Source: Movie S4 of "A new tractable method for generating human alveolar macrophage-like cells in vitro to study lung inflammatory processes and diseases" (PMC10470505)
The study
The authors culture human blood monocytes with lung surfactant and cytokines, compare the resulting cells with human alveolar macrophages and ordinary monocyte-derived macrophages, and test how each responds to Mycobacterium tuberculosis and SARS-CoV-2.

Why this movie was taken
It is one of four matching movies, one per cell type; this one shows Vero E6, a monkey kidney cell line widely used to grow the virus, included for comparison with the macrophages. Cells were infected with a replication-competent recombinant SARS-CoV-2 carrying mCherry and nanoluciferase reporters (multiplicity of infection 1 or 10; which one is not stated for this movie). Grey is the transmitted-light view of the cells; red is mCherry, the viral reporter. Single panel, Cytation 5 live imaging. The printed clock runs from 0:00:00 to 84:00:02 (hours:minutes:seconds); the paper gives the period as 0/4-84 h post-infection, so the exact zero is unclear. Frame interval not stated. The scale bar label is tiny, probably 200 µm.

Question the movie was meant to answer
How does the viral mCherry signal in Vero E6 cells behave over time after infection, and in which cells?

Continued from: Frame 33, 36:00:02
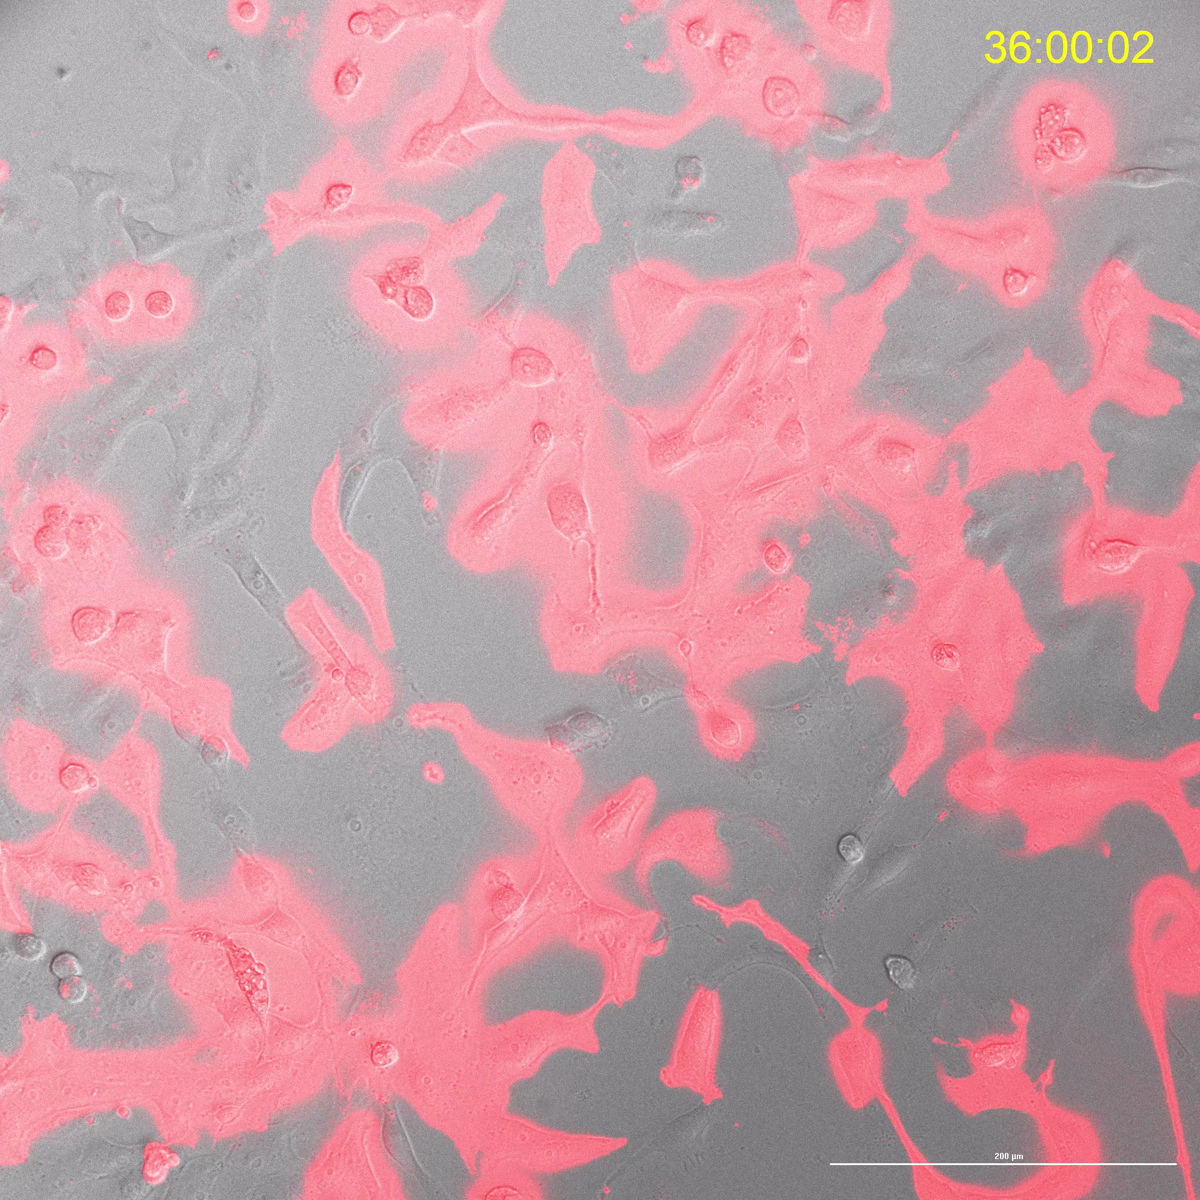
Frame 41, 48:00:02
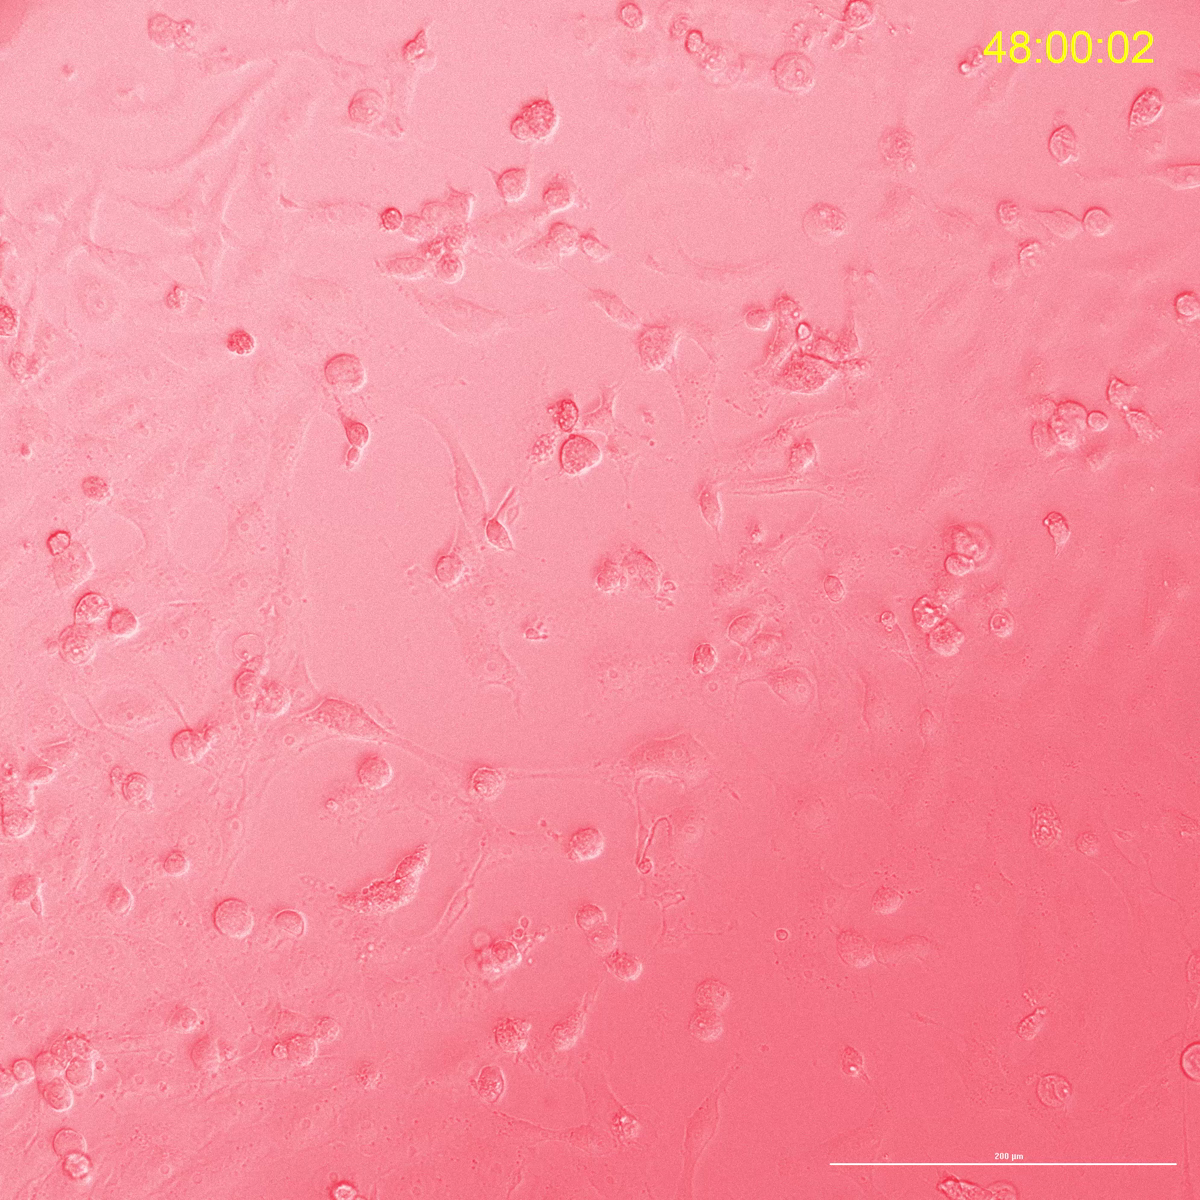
The Vero culture has split into two fates. Cytopathic collapse dominates the infected part: many broad, branched labelled cells present at 36 hours have been replaced by small, rounded, granular bodies, some blebbed or clustered, with thin retraction fibres and debris on the substrate. Where large labelled sheets lay in the lower right, scattered compact bodies and faint remnants are left. Viral takeover of host synthesis and membranes has probably led to failed adhesion and death, and some cells may have detached. Bare substrate has widened only slightly, from about an eighth to a sixth of the field, because flat cells with clear nucleoli still cover much of the left side, with rounded bodies lying among and on top of them. Many of these occupy the area where flat cells lacked mCherry at 36 hours, so they are probably late-infected or uninfected hosts.

mCherry no longer identifies infected cells, because cells and cell-free gaps alike sit at the display ceiling; the shading that remains comes from the transmitted light. Reporter released by lysing cells is plausible, since in other work the activity of an mCherry-nanoluciferase fusion builds up in the medium of infected Vero E6 cultures (PMC9603146). Out-of-focus light or a changed display could produce the same wash. This frame therefore shows widespread cell damage beside surviving spread cells, and cannot show which of them are infected.

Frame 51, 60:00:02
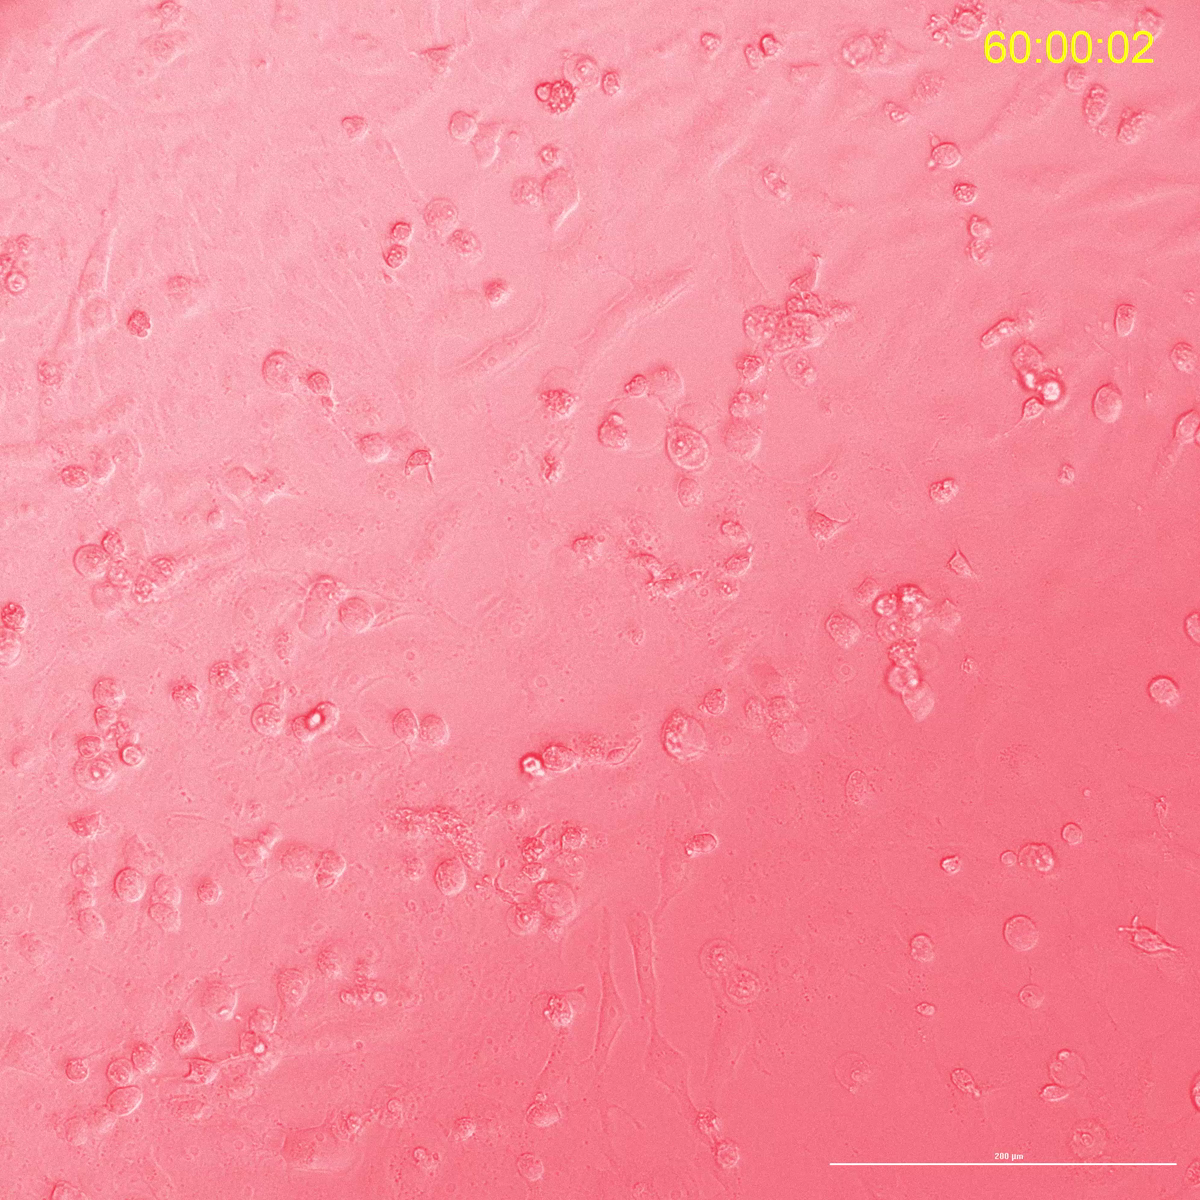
Spread Vero cells are reoccupying ground that the collapse left bare, even as dying cells accumulate above them. The central gap, smooth and empty at 48 hours, now holds broad flat cells with clear nucleoli and thin advancing-looking edges, and slender cells stretch across the lower middle. Bare substrate has fallen from about a sixth to a tenth of the field. Settled debris would roughen a gap but would not supply nucleoli and continuous cell margins, so survivors are probably spreading and migrating in, perhaps dividing too. They may descend from the flat cells that lacked mCherry at 36 hours, though the gaps between images prevent tracing them.

The stretched cells and long processes that bordered the central gap are no longer recognisable. Small granular bodies, clumps and debris crowd the left side and the middle. Many are probably host cells that lost adhesion, although loose bodies could also have drifted in. A few shrunken bodies have bright, refractile centres, consistent with condensed or dying cells. A compact granular mass left of centre may have loosened into the ragged mass now nearby.

mCherry still sits at the display ceiling in cells and gaps alike, so it shows neither a real gradient nor whether the advancing cells are uninfected, newly infected or infected without collapsing.

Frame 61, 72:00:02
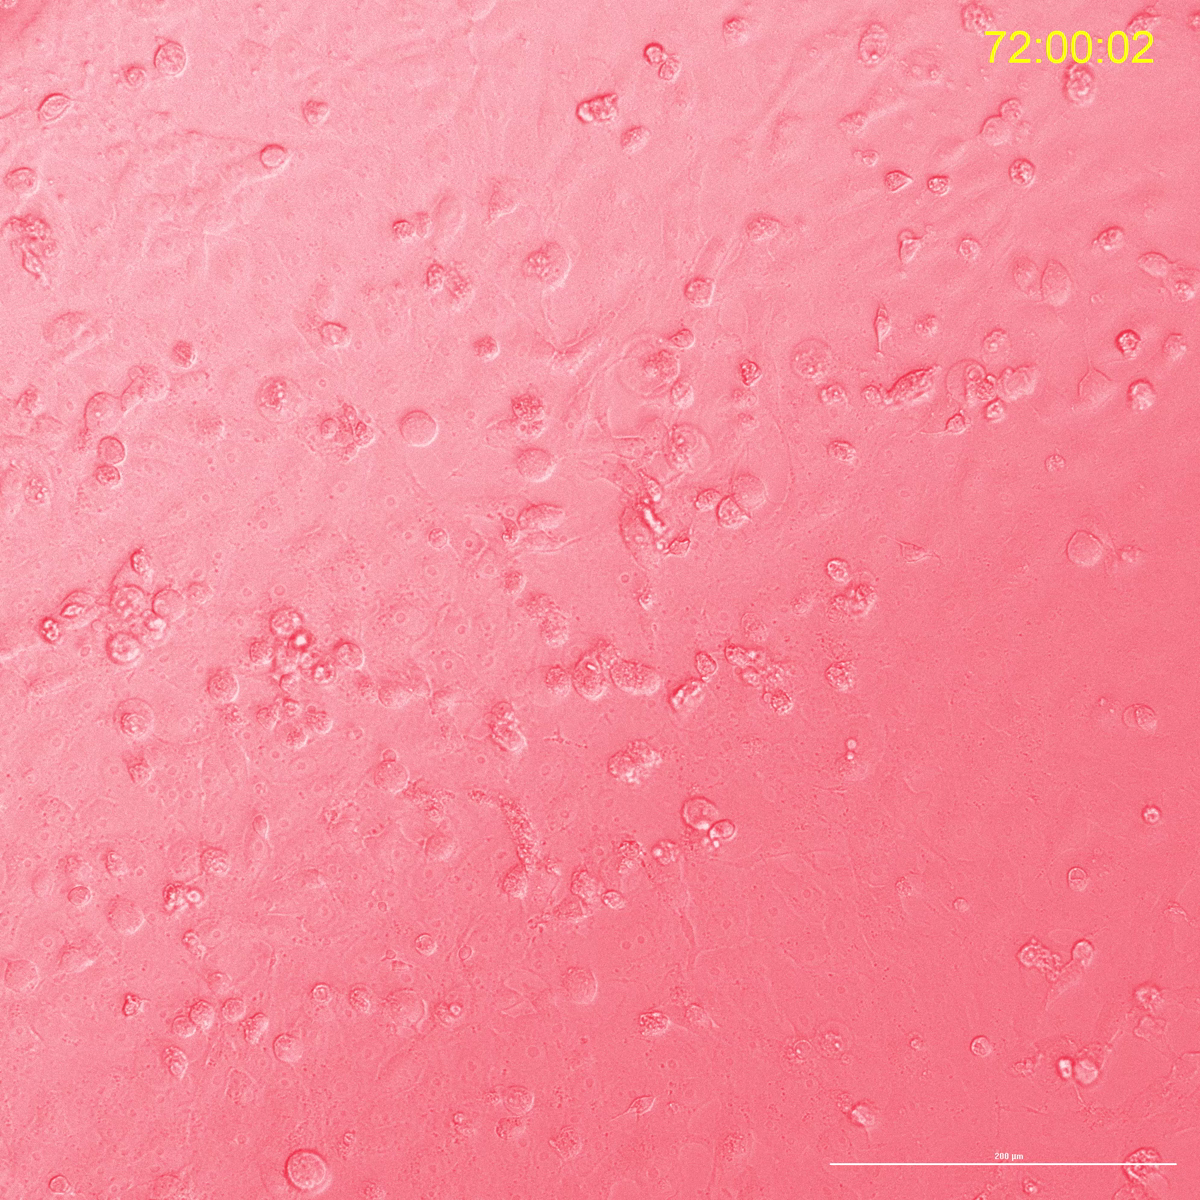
The surviving Vero cells have nearly rebuilt a continuous sheet beneath the dead and dying ones. Flat, polygonal cells with distinct nucleoli and joined margins now occupy the former central gap and the once sparse lower middle, leaving only a few percent of the field bare. Such coverage of ground that was empty a day earlier needs living cells that spread, move or divide, and not merely remnants holding on. The slender cells seen in the lower middle at 60 hours can no longer be picked out individually, apart from a thin process or two; they have probably flattened and joined this sheet, though some could have died.

Almost none of the rounded bodies seen 12 hours ago can be matched by position, and new clusters have formed on the left and across the middle. Dead or detached cells probably drift and stick together, so their rearrangement is poor evidence for active migration. A ragged granular mass left of centre seems to persist near its old place. The bodies look mixed: some are shrunken and granular, others smooth, pale and swollen. These forms could reflect condensation and later membrane failure, though no single cell can be followed between them.

mCherry remains at the display ceiling everywhere, so it reports neither further viral expression nor the infection state of the regrown sheet.

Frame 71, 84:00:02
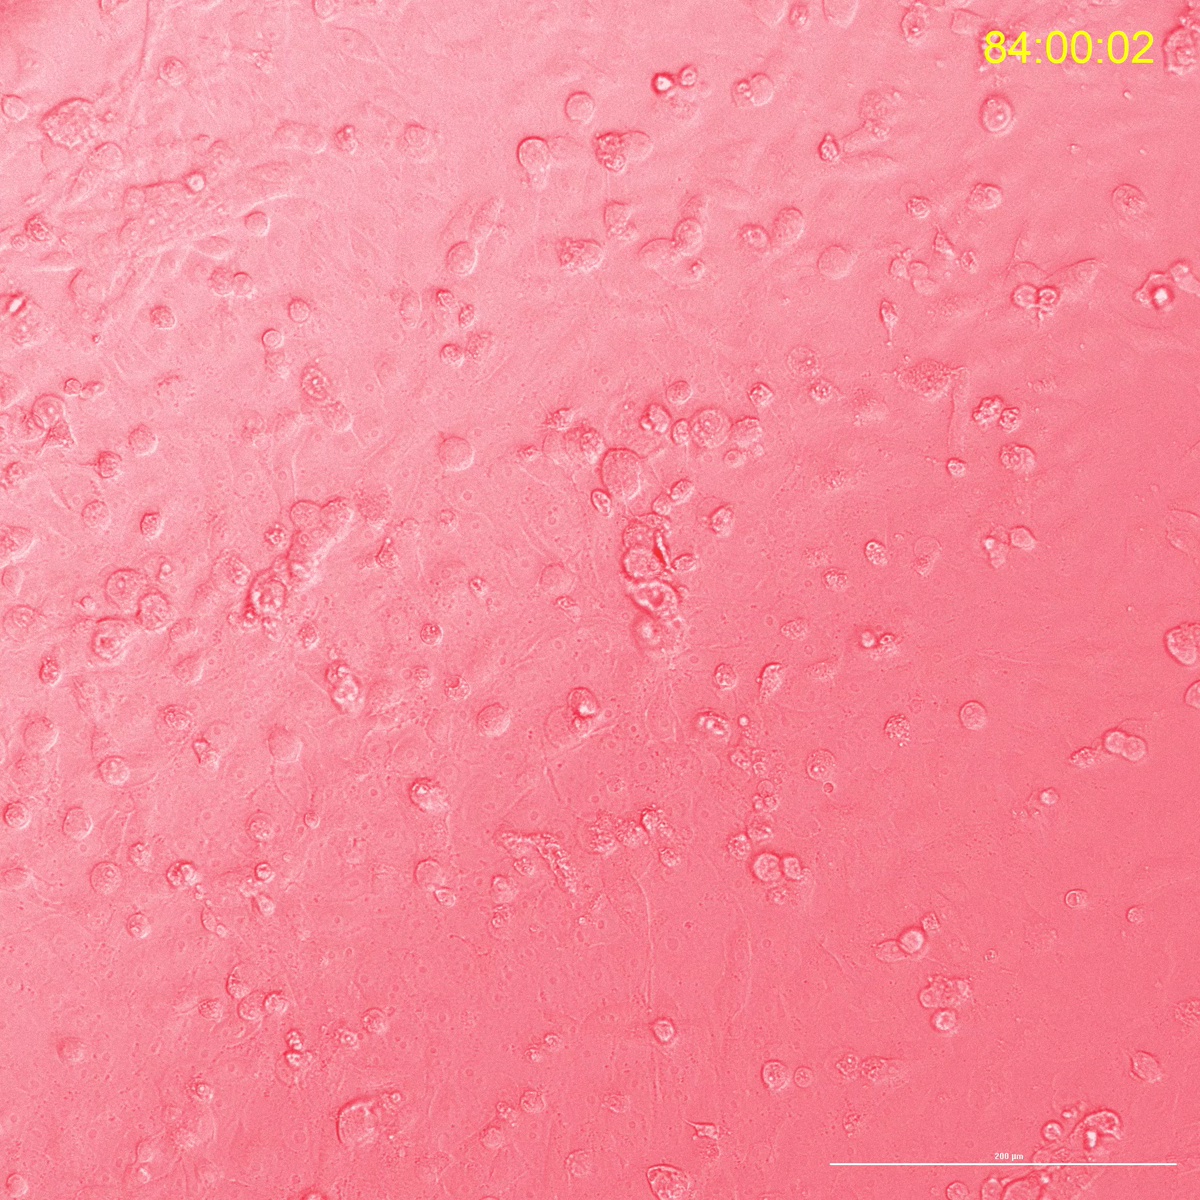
By 84 hours the Vero culture is a largely continuous sheet of flat cells strewn with rounded and granular bodies, so the cytopathic phase has not cleared the population. The sheet holds its coverage, with only a few percent of the field bare, and its cells keep visible nucleoli and margins; a bundle of elongated, aligned cells now crosses the upper left, and slender cells lie in the lower middle. These were spreading over empty ground between 48 and 72 hours, so many were probably alive then, although without a viability marker their present health is not proven.

The bodies on top keep being reshuffled. The left-hand clusters of 72 hours have broken up or moved, and other bodies now form a chain nearby. The central clump with a slit-like refractile core probably persists in nearly the same place, so some material stays anchored while rounded bodies gather around it. Others remain shrunken and granular, or smooth and swollen. Whether cells are still dying cannot be told from bodies that drift.

mCherry stays at the display ceiling throughout, so the readable viral record ends at 36 hours. The surviving sheet could be uninfected, poorly susceptible, or infected without collapsing, and the movie cannot separate these.

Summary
SARS-CoV-2 turns Vero E6 cells into virus factories: in other work, ACE2-rich cells take up virus, the replicase copies its RNA, and missing type I interferon genes leave neighbours poorly protected. Here mCherry, which must be newly made in the host, reports that takeover. At clock 0, three scattered, spread cells expressed it in a sparse culture. By 12 hours nine bodies did, some already rounded, blebbed or retracted, while unlabelled cells spread and apparently divided. By 24 hours several dozen cells were labelled, and by 36 hours mCherry and its glow covered nearly half the field, with flat unlabelled cells remaining. Release of progeny and new infections probably drove this spread, though late first infections may contribute. By 48 hours many broad infected cells had become compact, granular bodies, probably because viral takeover undermined adhesion and survival. Then the culture recovered its cover: flat cells with nucleoli entered the bare areas, which shrank from about a sixth of the field at 48 hours to a tenth at 60 and a few percent at 72 and 84, while rounded bodies and debris shifted and clumped on top. From 48 hours a field-wide wash hid which cells expressed mCherry.

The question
The movie answers partly. Images at 0, 12, 24 and 36 hours show mCherry rising from three isolated cells to much of the culture. It fills whole cell bodies, first in spread, attached cells and later in both spread and rounded ones; many flat cells remain without clear signal at 36 hours. The order of expression and then collapse is clear for the population, but individual cells cannot be tracked across 12-hour gaps, and the movie holds only eight distinct images. From 48 to 84 hours, mCherry sits at the display ceiling in cells and gaps alike, and the apparent gradient is only transmitted-light shading. Its cellular source, rise or decline is then unreadable; released reporter, out-of-focus light and a display change remain possible causes. Only cell damage and regrowth can be followed. Saturation prevents measuring viral load, and this movie alone cannot compare Vero cells with macrophages.

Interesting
1. A nearly continuous flat sheet forms after the collapse, over ground that was bare at 48 hours. I am confident that cover returned and fairly confident that living cells did it, but not of their infection state. They could be late or never infected, poorly susceptible, protected by interferon lambda, which Vero E6 can make against other viruses (PMC2887373), or infected without collapsing. Tracking with a viability dye, nucleocapsid staining and rechallenge would test this.

2. Infected cells keep different shapes: at 12 hours some have rounded while a long labelled cell stays spread, and both forms coexist at 36 hours. I am confident of the variation, but unsure whether it reflects infection age, viral dose or host state. Frequent imaging with a nuclear marker and synchronised infection could time expression to rounding in each cell.

3. Widespread fusion seems limited, since cell outlines remain visible inside labelled sheets at 36 hours. The absence of TMPRSS2 from Vero E6 (PMC9230092) could explain this; my confidence is moderate because saturation may hide borders. Membrane and nuclear markers, comparing Vero E6 with TMPRSS2-expressing cells, would reveal syncytia.

